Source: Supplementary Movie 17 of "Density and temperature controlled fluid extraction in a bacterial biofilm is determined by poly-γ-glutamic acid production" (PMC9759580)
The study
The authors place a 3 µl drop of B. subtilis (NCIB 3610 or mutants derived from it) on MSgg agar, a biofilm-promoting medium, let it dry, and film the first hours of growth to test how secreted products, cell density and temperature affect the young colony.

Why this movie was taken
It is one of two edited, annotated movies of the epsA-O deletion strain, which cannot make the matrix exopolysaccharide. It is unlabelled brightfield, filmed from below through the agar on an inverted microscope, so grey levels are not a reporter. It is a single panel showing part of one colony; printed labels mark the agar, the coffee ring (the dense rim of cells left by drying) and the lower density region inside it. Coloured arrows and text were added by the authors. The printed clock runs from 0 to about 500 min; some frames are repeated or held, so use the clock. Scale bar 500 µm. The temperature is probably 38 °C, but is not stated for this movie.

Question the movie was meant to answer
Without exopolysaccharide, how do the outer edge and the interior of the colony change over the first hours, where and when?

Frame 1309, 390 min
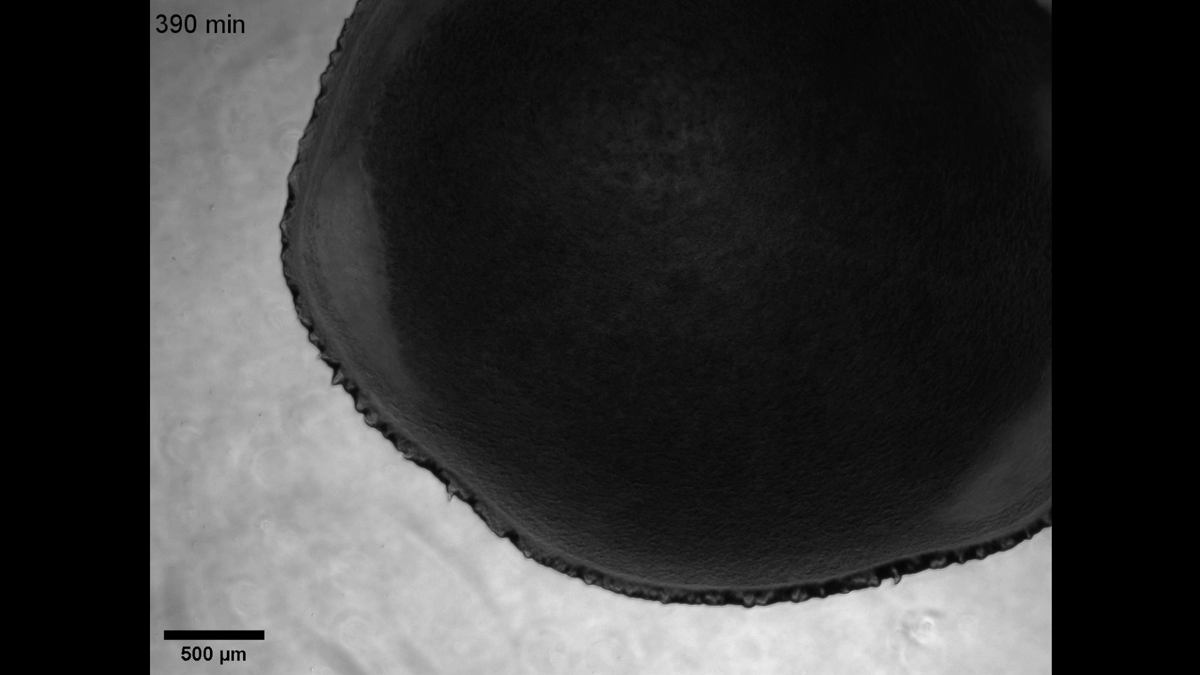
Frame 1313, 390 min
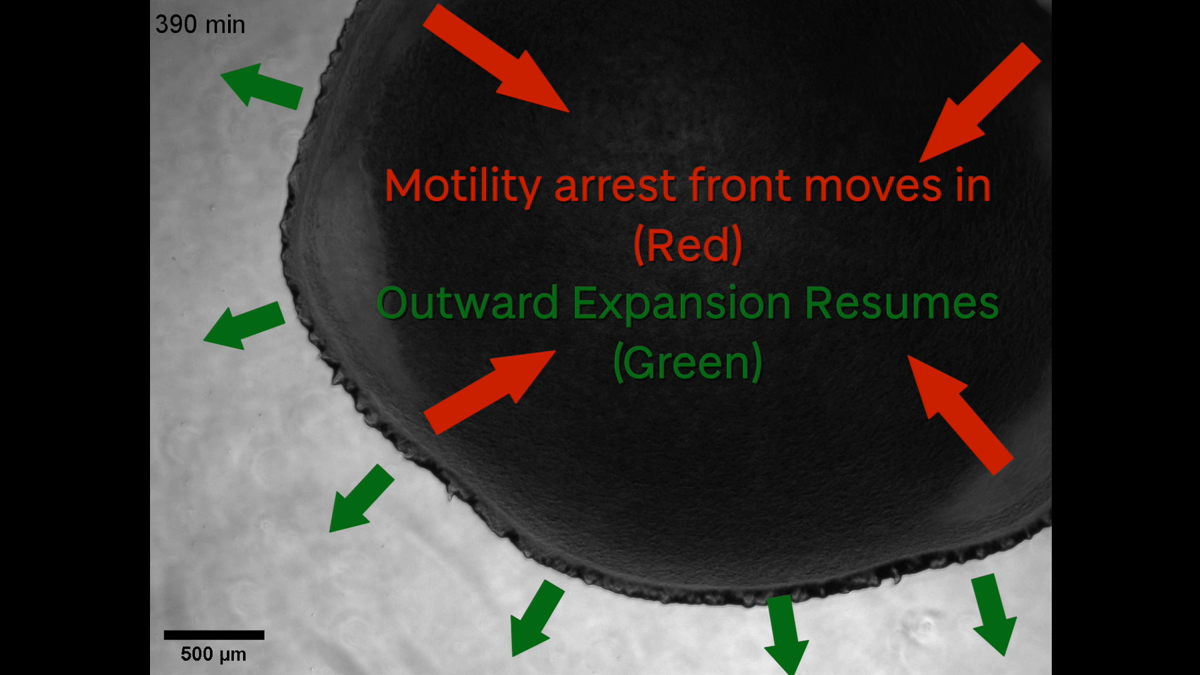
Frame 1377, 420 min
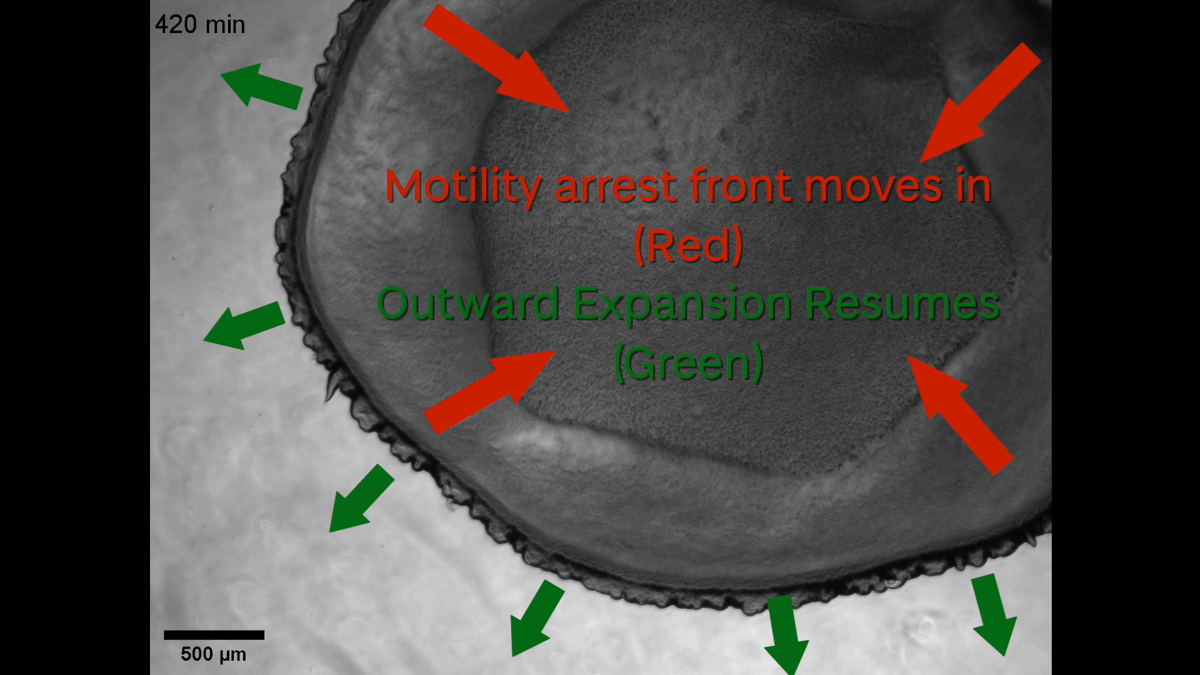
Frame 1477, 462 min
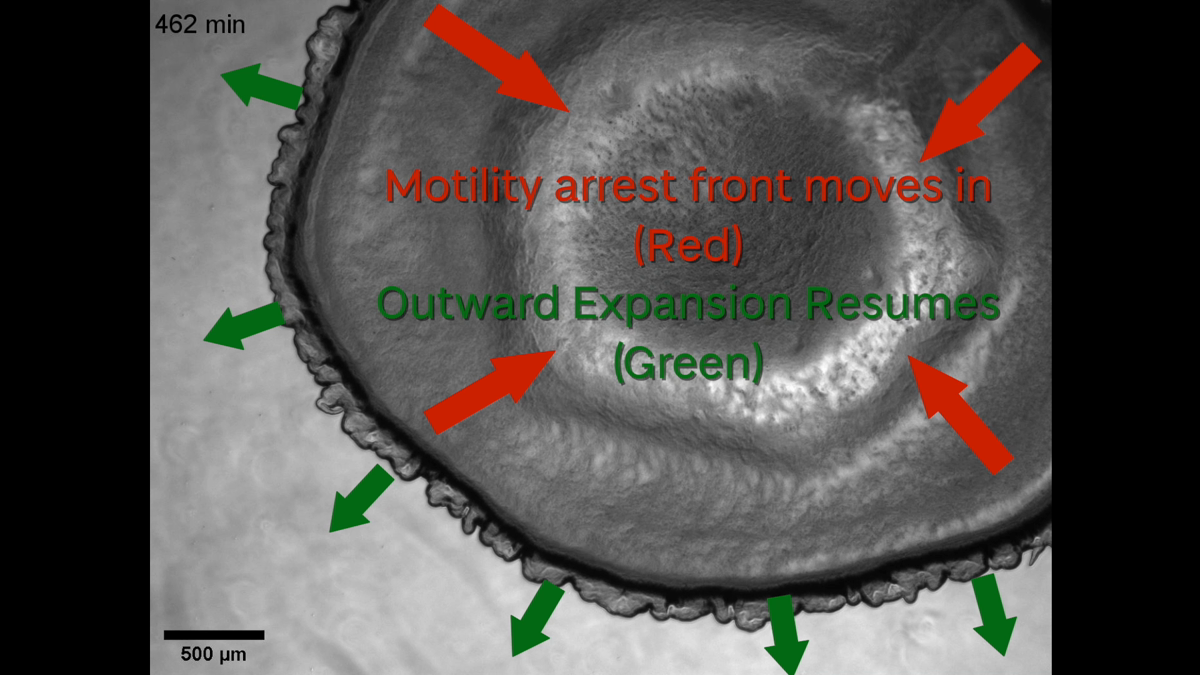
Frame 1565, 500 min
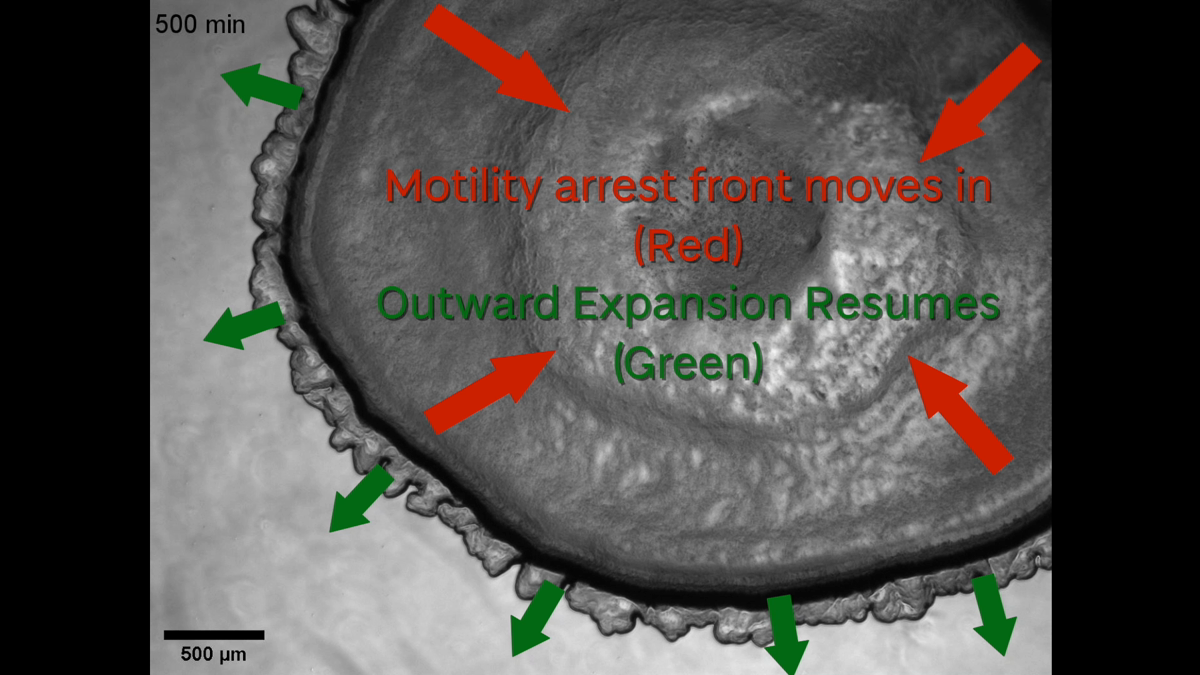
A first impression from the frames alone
The remaining centre stills almost together instead of being swept by the front. The notes found texture there still replaced within 2 min at 420 min, about half persisting by 426 and most by 432–436. A front at about 16 µm/min would have needed about an hour. A travelling margin followed by a collective stop suggests two causes, or one threshold that a well-stirred pool reaches all at once (oxygen, fluid depth, signal). The authors' caption describes only an inward-moving front.

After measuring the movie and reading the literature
Colony centre half-freezes together, then a wave finishes
In the one filmed colony lacking its main matrix sugar, swirling stops as a wave moving in from the rim, but most of the last 2.5 mm or so of centre loses much of its movement within about ten minutes, and a second, slower inward wave removes most of the rest.

Missing first: there is no second colony. Movies 12, 16 and 17 show one specimen, the other movies opened end before arrest, and nothing here measures speed, film thickness, oxygen or density. What follows describes one colony.

After fluid floods this exopolysaccharide-free colony, cells swirl everywhere. The authors describe the end of swirling as an arrest front moving in from the rim. The first reader proposed that the last central area stops nearly at once.

I asked whether each patch keeps its texture for two minutes. This recovers the known front, moving in at about 17 µm/min from 392 to 416 min. Near 420 min the margin slows. Texture then begins to survive across the enclosed centre: 9 of 9 depth bins pass half-persistence at 428-430 min, and in the unannotated copy 9 of 10 do so at 430-434. At single points, 6 of 7 cross between about 426 and 434. The earlier front would have needed about an hour.

Several measurements limit this. One of the 7 points, beside dark clusters in the upper centre, crossed about ten minutes early. In fine texture the edge leads. Above all, synchrony belongs to the first, partial loss of motion: bins spread over 8 min at a threshold of 0.5, 20 min at 0.7 and more than an hour at 0.85. Core flicker falls from 47 to 28 units, then holds at twice the arrested floor. Near-full persistence arrives as a second inward wave with the bright ring, from 434 to about 492 min. The centre slows together; it does not become still together. The authors' front thus describes the first margin and final settling but not the step between; their Fig. 3c curve probably joins the two (inference).

What could act on the whole centre? It brightens several-fold between 380 and 428 min at every depth. I read this as a shared pool thinning, clearing or thickening, with a residue settling last. But brightening is gradual and does not explain the sharp change, and the changing part of the texture had been falling since 388 min. An immobile layer forming beside cells that still swim, a stirred pool short of oxygen, and many small aggregates trapping cells all remain open.

The paper leaves the mechanism open. Of its figures I viewed only Fig. 3; the other figures and supplementary images are unchecked. The nearest other work is two-step arrest in crowded E. coli microwells and aggregate trapping in swarms. I found no report of this sequence in a short search. Fast imaging of sparse fluorescent cells at several depths, 410-440 min, in several colonies, would decide it.

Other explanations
(a) Layering, about 22%: an immobile sediment or skin appears across the centre while cells above or below keep moving. For: coarse texture persists before fine (core 0.79 against 0.35 at 428), fine flicker plateaus at twice the floor. Against: fine flicker itself falls by about 40% (47 to 28); a layer that also hides moving cells would escape this.
(b) Oxygen or energy exhaustion, or a signal, in a stirred pool, about 15%: fits synchrony; unmeasured; does not by itself explain the second ring.
(c) Many local nuclei (aggregates) growing and trapping cells, or glass-like crowding, about 15%: fits early persistence at dark clusters and the graded loss of motion; against it, 6 of 7 points cross within about 8 min. Density unmeasured.
(d) Imaging artefact, about 3%: against it, held frames removed, unannotated Movie 12 agrees, agar and the already arrested annulus stay flat.
(e) One continuous front at the earlier speed: contradicted for the first loss of motion (9 of 9 and 9 of 10 bins); it fits only the final settling.

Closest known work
Nearest: PMC9759580 (source, opened): same colony and arrest front. Left as new: the near-synchronous partial loss of motion between the first front and the later, slower wave, in this one colony.
PMC11238424 (passages read): uniformly grown E. coli lose motion in two steps (orientation, then complete glass) as density rises; similar idea, but in a 71 µm well, another organism and a measured density cause.
PMC9200279 (passages read): B. subtilis swarm-to-biofilm by nucleation and trapping into stationary aggregates; may apply to the early clusters here, but not reported as a millimetre-wide step between fronts in the passages read.
PMC9486643 (passages read): NCIB 3610 matrix-mutant colony growth; no arrest timing in those passages.
PMC7963483 (abstract only): stress-induced local swarm-to-biofilm transition.

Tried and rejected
Unchanged swimming under an added static pattern: disfavoured, the changing part also fell. Coherent sliding mistaken for loss of persistence: best shift zero from 436 in all regions; before that correlations are too low to judge. Annotation or compression: Movie 12 agrees. Second epsA-O colony (Movie 18) and spin-coated strips (19, 21): end before arrest. Not run: wild-type arrest (Movies 1, 5, 6), since all 5 openings were used. Failed runs redone: memory, code slip (24), no output (32).

